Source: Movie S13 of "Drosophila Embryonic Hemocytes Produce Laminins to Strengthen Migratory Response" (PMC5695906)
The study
The authors film hemocytes (embryonic blood cells, mostly macrophages) moving through living Drosophila embryos, and test what laminins, which are extracellular matrix proteins, and the trafficking GTPase Rab8 do in their migration and in their lamellipodia (thin, sheet-like protrusions).

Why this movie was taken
It is the Rab8 test in the phase called random migration, when hemocytes move locally on the ventral side. It is a ventral view of a stage 15 embryo. Hemocytes express GFP-Moesin, which labels actin-rich structures (shown in white on black), together with a dominant-negative form of Rab8 that blocks Rab8 function; expression is hemocyte-specific. Single panel; controls are in a separate movie. Confocal images were taken 60 s apart for 22 min. The printed clock runs from 0:00:00 to 0:00:22, so it appears to count minutes in the seconds place. The colour bar under the image is a time scale. Scale bar 30 µm.

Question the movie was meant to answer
How do hemocytes with Rab8 function blocked move, and what do their lamellipodia look like over time?

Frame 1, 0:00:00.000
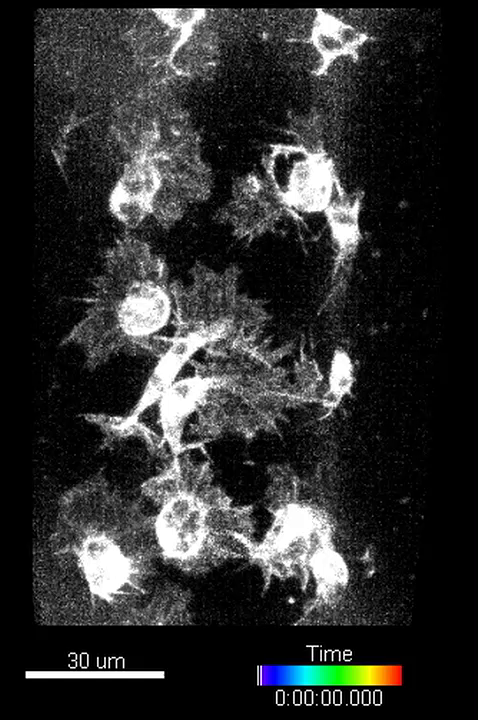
Hemocytes, the embryo's macrophages, are spread along the ventral side at stage 15, crawling between the epidermis and the nerve cord. In normal embryos, a hemocyte pushes out a broad lamellipodium by polymerising branched actin, stiffens it with bundled microspikes, grips the matrix and pulls its body along. Contact between two fronts usually makes both cells retract and turn away, which keeps them dispersed (PMC4398973). Hemocytes also make matrix, including laminins. Rab8 serves post-Golgi traffic, and in fly follicle cells it drives basal secretion of basement membrane proteins (PMC10939200), so blocking it could starve cells of matrix or of adhesion proteins. Because the dominant-negative form is expressed only in hemocytes, any defect should start with them.

Rab8-blocked cells can clearly still build lamellipodia: GFP-Moesin reveals thin, serrated actin sheets, some reaching 15–22 µm from compact bodies about 10 µm wide, with spikes running to their edges. Some cells are round with a wide skirt, while others are elongated and joined to neighbours by narrow processes. Dark holes in several bodies are probably phagosomes, though the nucleus would also look dark.

No axis is marked. I call the gap between the two rows in view the midline, and medial means toward it, but hemocytes form three rows by now. The row that spreads sheets on both sides could itself be the midline row, and the thinner, edge-on row a lateral one. Anterior is likewise assumed.

One frame cannot show speed or turnover, nor whether this unevenness is abnormal.

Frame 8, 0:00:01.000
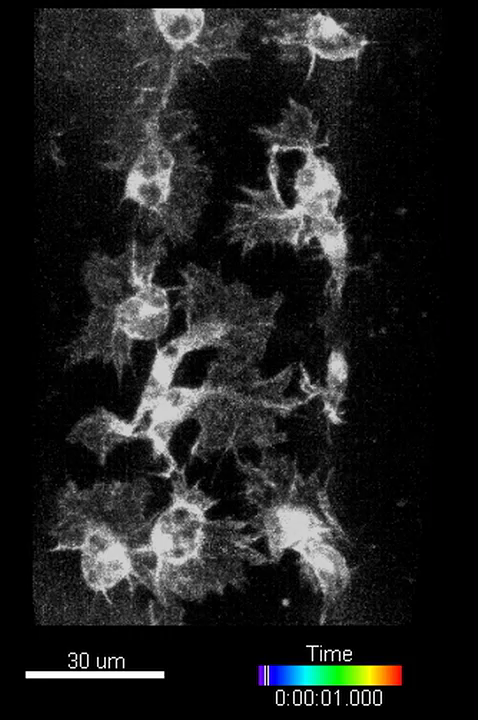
Within one minute the Rab8-blocked hemocytes rebuild much of their leading-edge actin while their bodies hardly travel, mostly 1–3 µm. The round posterior cell loses most of its anterior lobes, keeping short spikes there, and spreads a wider sheet posteriorly. Its neighbour across the midline extends a spiky lamellipodium anteriorly, roughly where there was only a small lobe. The central elongated cell's branched side process now ends in a small fan, and a gap has opened between its body and its large sheet.

Assembly at one edge paired with loss at another suggests that branched-actin polymerisation and local retraction are both still running, so blocking Rab8 has not frozen the lamellipodia. Protrusions pointing different ways would give little net pull, but one interval cannot show poor persistence. Processes still join several cells, so no clear separation after contact is visible yet. The overall dimming affects all cells, so it probably reflects display or imaging rather than actin loss.

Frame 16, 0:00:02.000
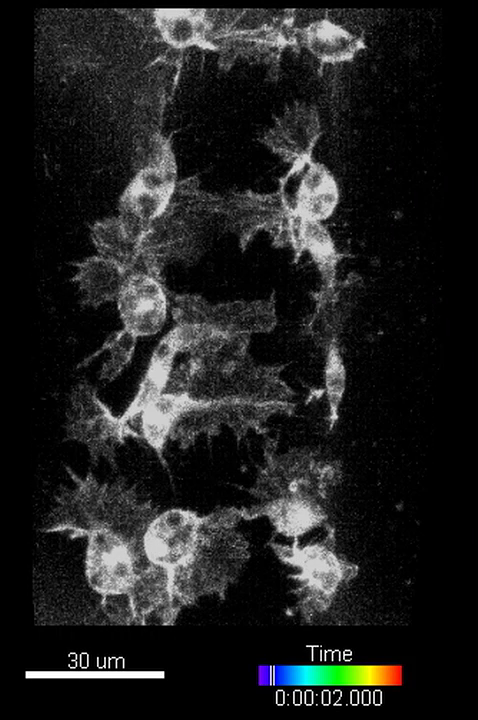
The Rab8-blocked hemocytes are now separating at some contacts while meeting at others. The two overlapping cells in the posterior lateral group have pulled apart, leaving a dark cleft crossed by a thin strand, the first visible hint of contact repulsion here. Adhesion probably persists at that strand while the cortex retracts around it. Nearby, the central elongated cell has withdrawn its posterior process from the round cell, leaving a fine, probable retraction fibre, and the round cell has lost its facing spikes. The back edge of the central cell's sheet has drawn in and frayed, while actin sheet has refilled much of the gap beside its body.

Further anterior, a hemocyte on each side of the midline now meets its partner through fibrous sheets, so new contacts are still being made. Bodies again shift only about 1–2 µm, so lamellipodial turnover far outpaces travel. Rab8 block therefore spares rapid protrusion and retraction, but whether their rate or coordination is abnormal needs the control.

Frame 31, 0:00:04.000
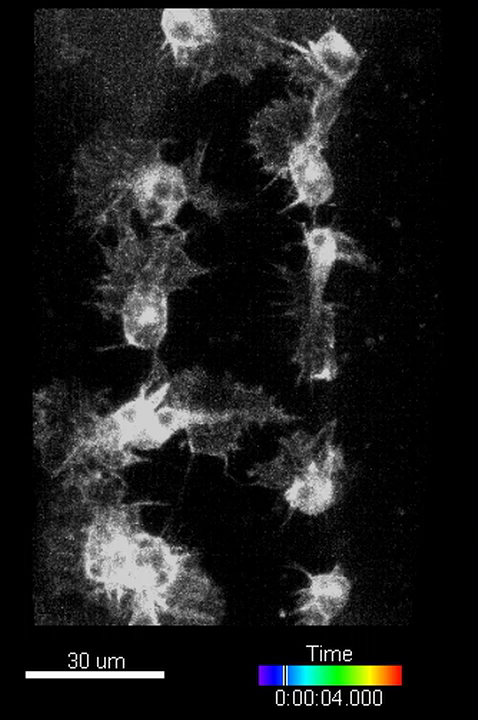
Rab8-blocked hemocytes are now breaking several contacts and repolarising, and some bodies finally travel. In the posterior lateral pair the connecting strand is gone and each body has moved 5–6 µm in opposite directions, doubling the distance between them to about 22 µm. In the same row further anterior, two stacked hemocytes have also come apart, leaving a clear gap between bodies that had touched. Across the anterior midline, the fibrous contact has been lost. One partner has withdrawn most of its facing sheet and spread a new one on its lateral side, which fits contact repulsion, where actin assembly shifts away from the contact. Local retraction may contribute too.

Repulsion is not universal. The two posterior cells on the other side of the midline have drawn together until their bodies abut, perhaps because adhesion persists. The central elongated cell has contracted its anterior arm, leaving a narrow link to its neighbour, while its medial sheet persists and a lateral sheet widens.

Rab8 block therefore does not abolish contact release or short-range movement, though whether either is weakened needs the control.

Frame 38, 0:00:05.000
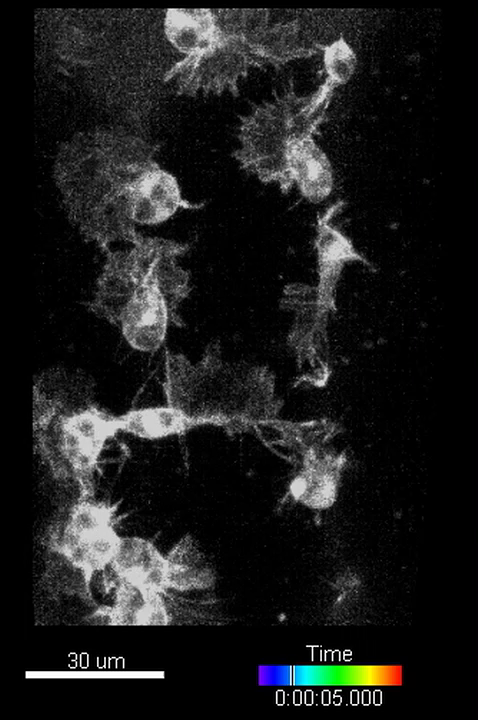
Contact and repolarisation now dominate: several Rab8-blocked hemocytes shift their actin to one side within a minute. The compact central mass has resolved into two bodies pulled apart along the lateral–medial axis but still joined by a narrow bridge. The medial one has lost its posterior sheet, leaving fine, probable retraction fibres, and built a broad sheet anteriorly. Its process reaches across the midline, where strands arc to the opposite hemocyte, so one contact stretches while another forms.

The posterior pair that abutted is also drawing apart, and one partner carries a ribbed, fan-like lamellipodium facing free space. Abutting therefore did not mean lasting adhesion. Further anterior, a hemocyte has dropped its medial sheet to a spike and spread a wide lateral one, with little body travel.

Arp2/3-type assembly at one edge and contraction at the other would explain this. The far posterior hemocyte has nearly vanished, probably by leaving the focal plane or field.

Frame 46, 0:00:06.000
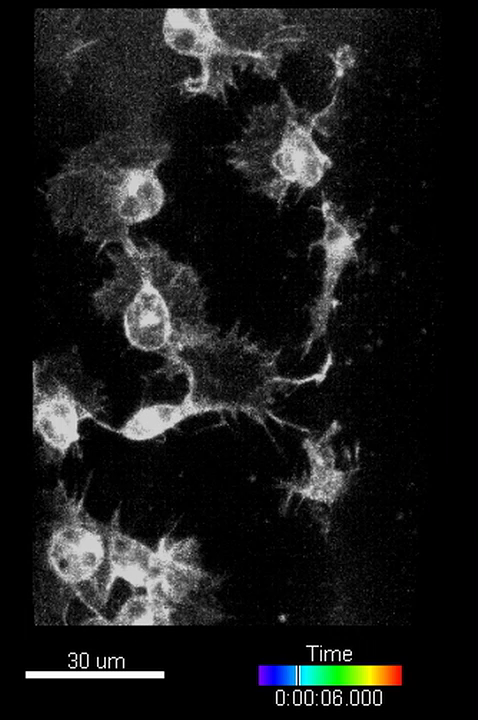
The Rab8-blocked hemocytes are drawing apart, and the ties between them are being stretched to threads or lost. The lateral body of the central pair has moved about 6–7 µm away, thinning the thick bridge to a fine tether, which suggests that adhesion persists at a point while contraction pulls the bodies apart. That body has also lost its link to the posterior group, where spikes now face a gap and the lateral cell has rounded up away from its neighbour.

The medial partner keeps its anterior sheet but has lost most of the arcs to the opposite hemocyte. It stays connected: a thickened strand reaches its anterior neighbour, and a curved process from the lateral chain meets its sheet.

Further anterior, a hemocyte withdraws its medial spike as its body shifts about 3 µm toward its broad lateral sheet, a coordinated step of front traction and rear release. Rab8 block therefore still permits polarised crawling, at least briefly.

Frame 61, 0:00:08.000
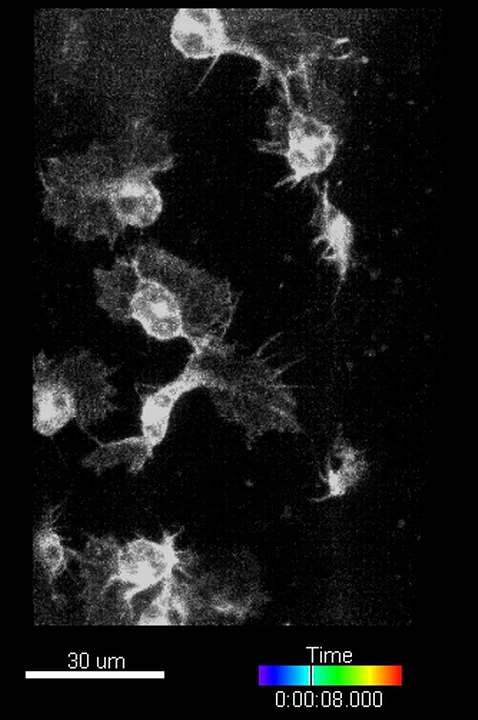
Rab8-blocked hemocytes go through short contact-and-release cycles here. In the posterior group, the lateral cell met its neighbour again through a bright, actin-rich junction, then by minute 8 had moved about 4–5 µm away, leaving only faint sheet and a thin strand. In other hemocyte studies, actin networks couple at contacts, build tension and recoil. That could explain this separation, although overlapping cells could also brighten the junction.

The central elongated cell first drew its sheet edge into a strand touching the hemocyte across the midline, then lost that contact, and its partner compacted. Its tether to the lateral cell slackened, and the tail grew a fan-shaped lamellipodium while the medial sheet persisted. Two opposed fronts now probably compete, which would limit net travel.

Anteriorly, a hemocyte's wide medial sheet collapsed to spikes as strands joined it to the anterior-most cell, fitting contact-triggered retraction. Rab8 block still leaves the rear able to become a front.

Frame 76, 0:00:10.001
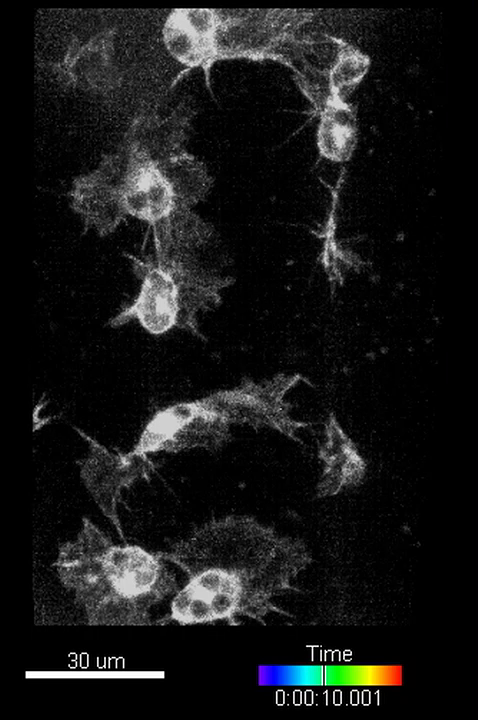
The Rab8-blocked hemocytes release one contact while forming others, and two cells now crawl convincingly. The cell next to the central elongated hemocyte first narrowed their junction to a thread, then broke it by minute 10. Its sheet persists toward its anterior neighbour, whose body has shifted about 3 µm medially, and fine strands now bridge the two.

The elongated cell's tail fan swung posteriorly and extended until its tapered tip reached a posterior hemocyte. It also keeps a strand toward the lateral cell, which is leaving the field. This tail now looks pulled between two anchors, probably under tension, while the medial sheet has narrowed.

In the posterior group, the spiky, actin-rich junction was replaced by sheets facing away from each other. One partner advanced about 9 µm or more in two minutes behind a broad medial lamellipodium. Across the midline, an anterior hemocyte moved about 7 µm laterally and anteriorly, toward a neighbour it is joined to by strands, while its medial sheet broke up into spikes; pulling by the strands may have helped. Rab8 block therefore does not prevent productive migration, although comparing its speed or persistence needs the control.

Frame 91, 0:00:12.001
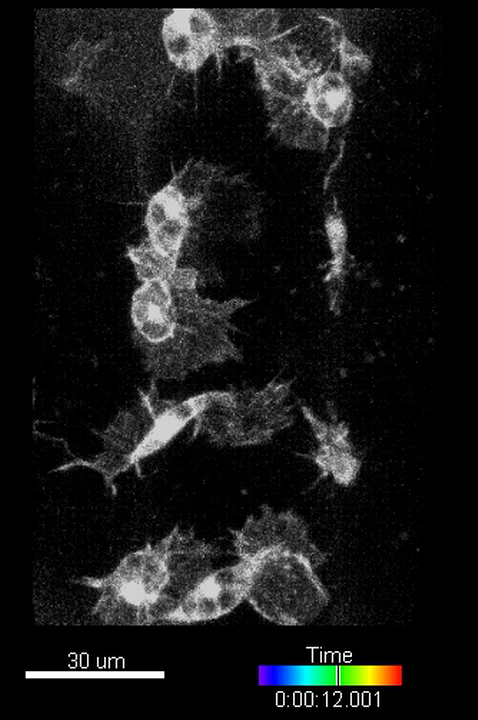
The Rab8-blocked hemocytes meet, then redirect their actin away from the meeting point. In the anterior lateral pair, the fine strands thicken into an actin-rich bridge by minute 11. The front cell loses its lateral and anterior skirt, and its body moves about 7 µm toward its partner, roughly halving the gap. By minute 12 a dark notch separates their two sheets, and the partner's sheet points posteriorly and medially. Actomyosin tension across the bridge probably draws the bodies together while protrusion is suppressed beside the contact.

The central cell's tail narrows to a thread on the posterior hemocyte, then lets go and breaks into lateral strands, supporting the idea that it was under tension. Across the anterior midline, a hemocyte moves about 7 µm anteriorly and replaces spikes with a broad sheet, so assembly remains fast.

In the posterior medial cell, the wide sheet shrinks as a smooth-rimmed, dim disc about 17 µm wide appears beside it. This could be a folded lamella or another cell entering the focal plane.

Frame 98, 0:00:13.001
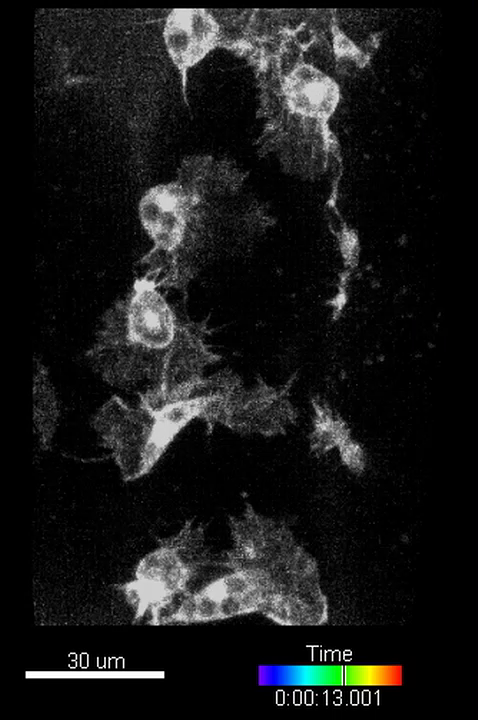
The Rab8-blocked hemocytes pass from one contact to the next. In the anterior lateral pair, the actin-rich bridge frays into thin strands ending in a bright cap on the posterior partner, and the bodies separate by about 2 µm, as if the junction is being peeled apart under tension. Within the same minute that partner spreads a lateral lamellipodium about 10 µm wide where it had almost none, while its medial edge draws back. Its posterior sheet and a fine strand now meet the central elongated cell, so release at one pole accompanies new assembly and contact elsewhere.

The central cell, freed of its posterior anchor, loses most of its lateral strands and shortens into a triangular body with a lateral sheet spanning its arms, which fits recoil and re-spreading.

In the posterior medial cell, most of the disc's bright anterior rim dissolves into one continuous sheet. This favours a folded lamella flattening out over a separate cell, though overlap remains possible.

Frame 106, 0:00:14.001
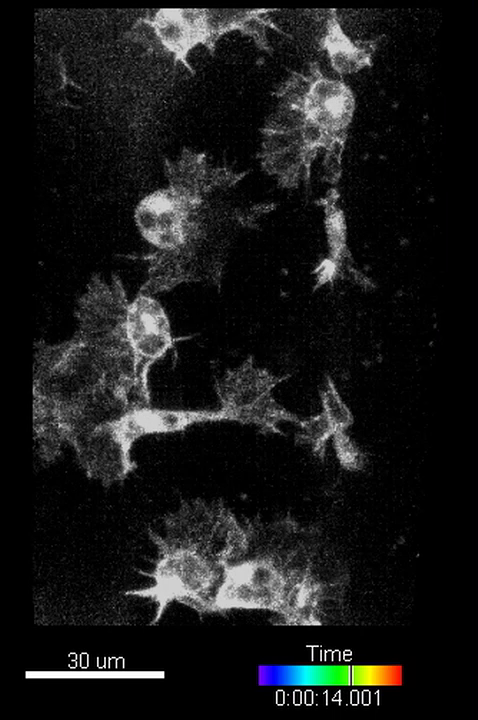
The Rab8-blocked hemocytes resolve old contacts and redistribute their lamellipodia within a minute. In the anterior lateral pair the junction has given way: the strands and bright actin cap are gone. The posterior partner has lost its medial sheet, keeping a spike, while its lateral lamellipodium expands to merge with a sheet at the field edge. Yet its former neighbour spreads a spiky sheet back toward it, so release does not make both cells turn away.

The central cell swings its lateral arm in and re-elongates across the midline, where its tapering sheet meets processes of the opposite hemocyte. It is probably stretched between contacts again, so its recoil was brief.

Posteriorly, the lateral cell builds a broad anterior lamellipodium while its medial neighbour loses most of its wide sheet and compacts, with an actin-rich border between them. This fits local inhibition of protrusion by contact, though a focal shift could dim the sheet. Anteriorly, the mesh across the midline has broken and one partner has a radially ribbed fan. Rab8 block still permits fast lamellipodial turnover.

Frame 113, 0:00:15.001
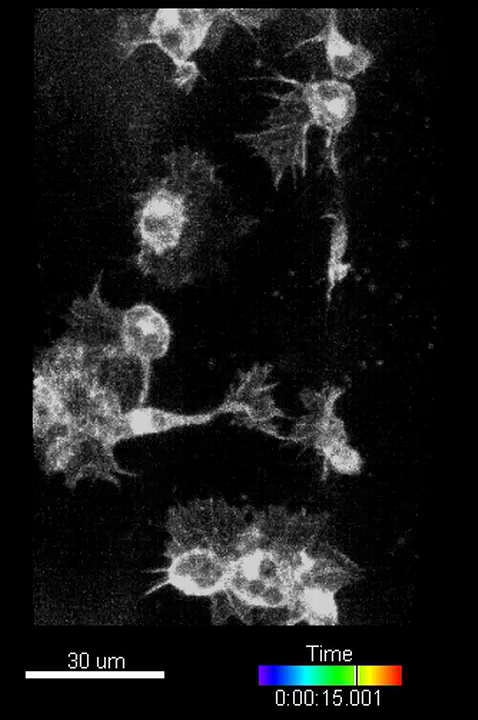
The Rab8-blocked hemocytes in the posterior group now close ranks instead of repelling. The gap between the lateral cell and its medial neighbour shuts until their bodies abut, yet both keep broad lamellipodia pointing anteriorly, side by side. The medial cell has re-spread the sheet it had just lost, which weakens my suggestion that contact was suppressing its protrusion. The lateral cell's thick, spiky rear rounds into a smooth actin-rich cortex with two thin processes, as if it has released its rear anchors. A compact, bright hemocyte also appears beside them, probably entering the focal plane or field.

The central cell's transverse arm thins, and its far sheet condenses into a branched fan, still linked by a fine strand to the opposite hemocyte, which has rebuilt a fan of its own. Its body shifts only about 2 µm, so contraction mainly reshapes the arm, probably under tension.

In the anterior lateral pair, the spiky sheet that reached back has withdrawn, and its partner has lost its medial spike, so the two have now separated cleanly.

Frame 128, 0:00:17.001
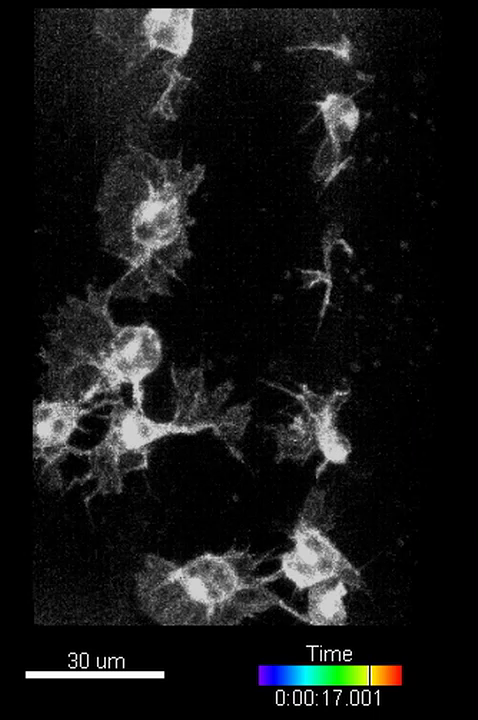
The abutting posterior Rab8-blocked hemocytes now repel after all, so their close packing was a brief contact phase. Over the first minute their bodies stay together while a notch opens between the two anterior sheets. In the next, the medial cell jumps roughly 8–10 µm away, leaving fine strands. The lateral cell loses its anterior sheet and builds one on the side away from its neighbour. A slow hold followed by fast separation suggests tension built at the junction and was then released, with actin assembly shifting to free edges.

The central cell's arm loses its link across the midline and rebuilds a ribbed sheet. Beside its body, the broad lateral sheet opens into holes and strands, probably as contraction pulls on remaining adhesions between cells. The posterior partner of the anterior lateral pair moves about 4–5 µm toward the central cell, shortening their connecting process. The front cell shifts its sheet from medial to lateral and touches that partner again, so their clean separation was short-lived.

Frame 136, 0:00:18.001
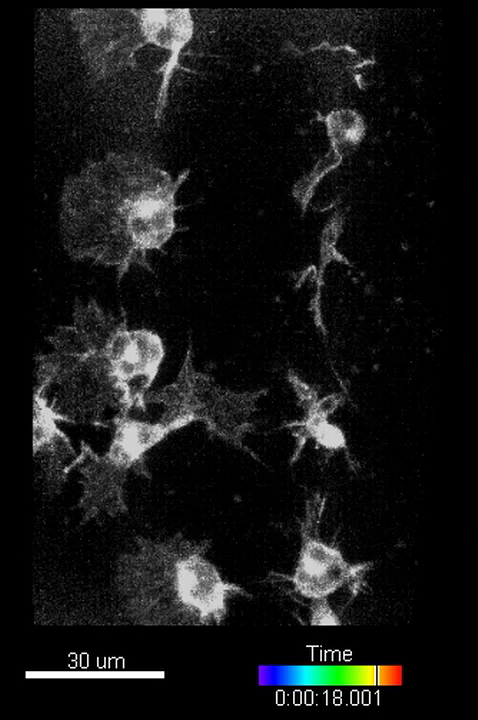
The posterior pair of Rab8-blocked hemocytes completes its repulsion. The linking strands are gone and the facing sheets have shrunk to spikes. The gap between the bodies widens by about 4–5 µm, mostly because their facing edges draw in, since the body centres separate by little more than 1 µm. One partner keeps a broad sheet only on its far side, so actin assembly has moved away from the lost contact.

The front cell of the anterior lateral pair repolarises even more clearly. It drops its strand to its partner, reduces its medial and posterior sheets to spikes, and extends its lateral lamellipodium by about 8 µm into a broad, nearly smooth-edged fan. Its body moves only 1–2 µm, so protrusion precedes traction.

The central cell turns its arm's separate lobes into one webbed sheet. The opposite hemocyte swaps its facing sheet for pointed processes, although any contact between them is unclear. Beside the central cell, some holes refill with sheet as the far lateral cell leaves the field, joined by a taut strand.

Across the midline, a branched process lengthens posteriorly toward the next hemocyte, though its body may lie out of focus.

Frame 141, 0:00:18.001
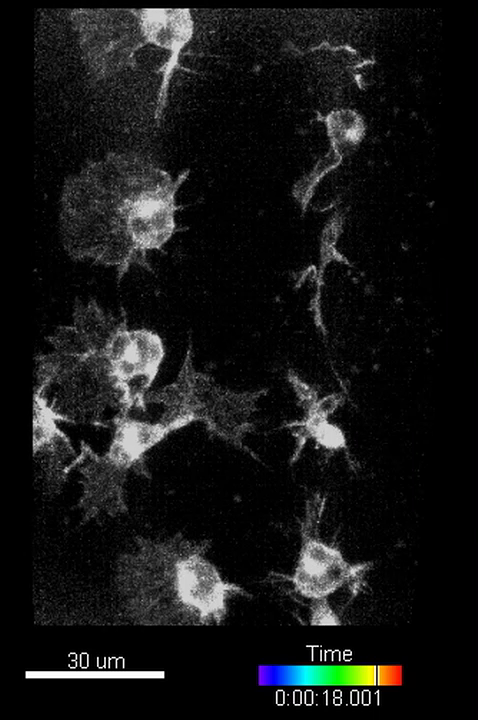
The Rab8-blocked hemocytes show no change here: the clock still reads minute 18, and every cell body, sheet and process keeps its shape and place. This is the same confocal time point held on screen, so the stillness does not mean that the cells paused or that actin turnover slowed. Nothing can be added about speed, persistence or contact release until the next time point. The two polarised cells, the front cell of the anterior lateral pair and the lateral cell of the separated posterior pair, both still have a wide lateral lamellipodium and only spikes medially. Whether their bodies follow those sheets remains the open question.

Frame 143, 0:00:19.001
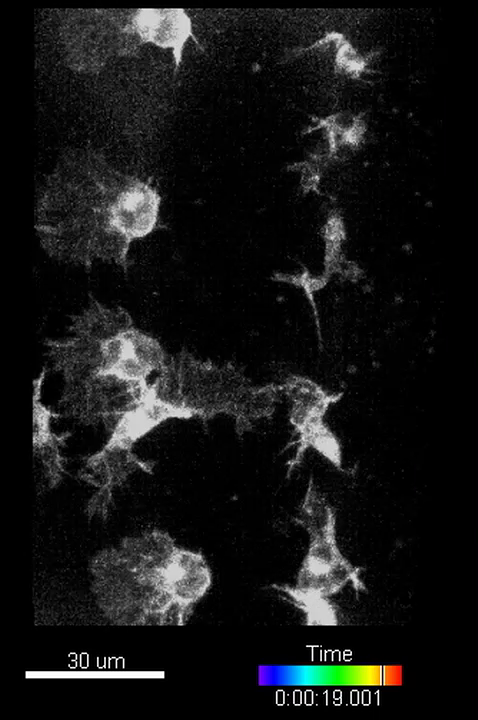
The two polarised Rab8-blocked hemocytes now follow their lamellipodia, answering the question left open a minute ago. The front cell of the anterior lateral pair and the lateral cell of the separated posterior pair each move about 3–4 µm toward their lateral sheets. Both lose most of their medial spikes, and their rears round into smooth, actin-rich rims. Front traction followed by actomyosin-driven rear release would explain this, so protrusion and body movement remain coupled.

The central cell's webbed arm extends across the midline as a broad sheet and meets the opposite hemocyte, whose pointed processes have filled into a facing sheet. Its body also gains a thick, bright junction with the posterior partner of the anterior lateral pair, although overlap could add to the brightness.

Elsewhere, the anterior-most lateral cell withdraws about 10 µm of its posterior process. The branched process across the midline loses its fine posterior thread, while the posterior medial cell widens its anterior spikes into a sheet. Rapid retraction and assembly therefore still coexist.

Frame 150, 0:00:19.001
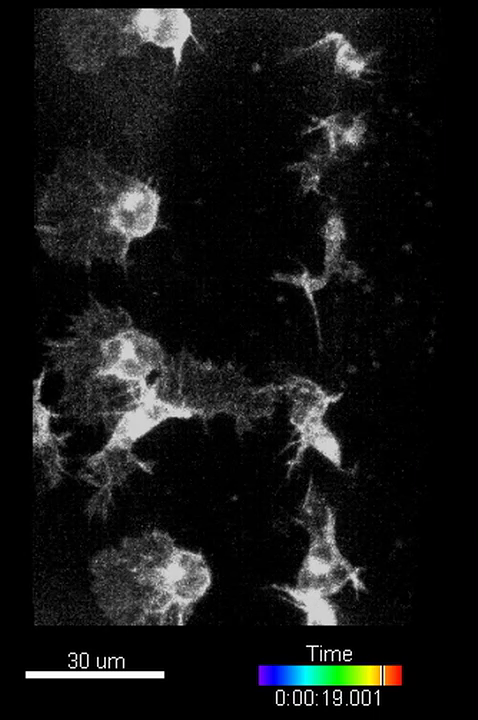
The Rab8-blocked hemocytes show no change, because this is still the minute-19 time point: the clock has not advanced, and every body, sheet and process keeps its shape and place. The stillness therefore says nothing about slower actin turnover or cells settling onto their contacts.

Two contacts remain unresolved. The central cell's broad sheet still meets the opposite hemocyte across the midline, and its body still shares an actin-rich junction with the posterior partner of the anterior lateral pair. Earlier contacts here often lasted only a few minutes before the cells pulled apart, so either could release next, but this time point cannot show whether tension is building at them. The two hemocytes that stepped laterally still have wide sheets ahead and smooth rears. Whether they keep going, which would be a first hint of persistence, needs the next time point.

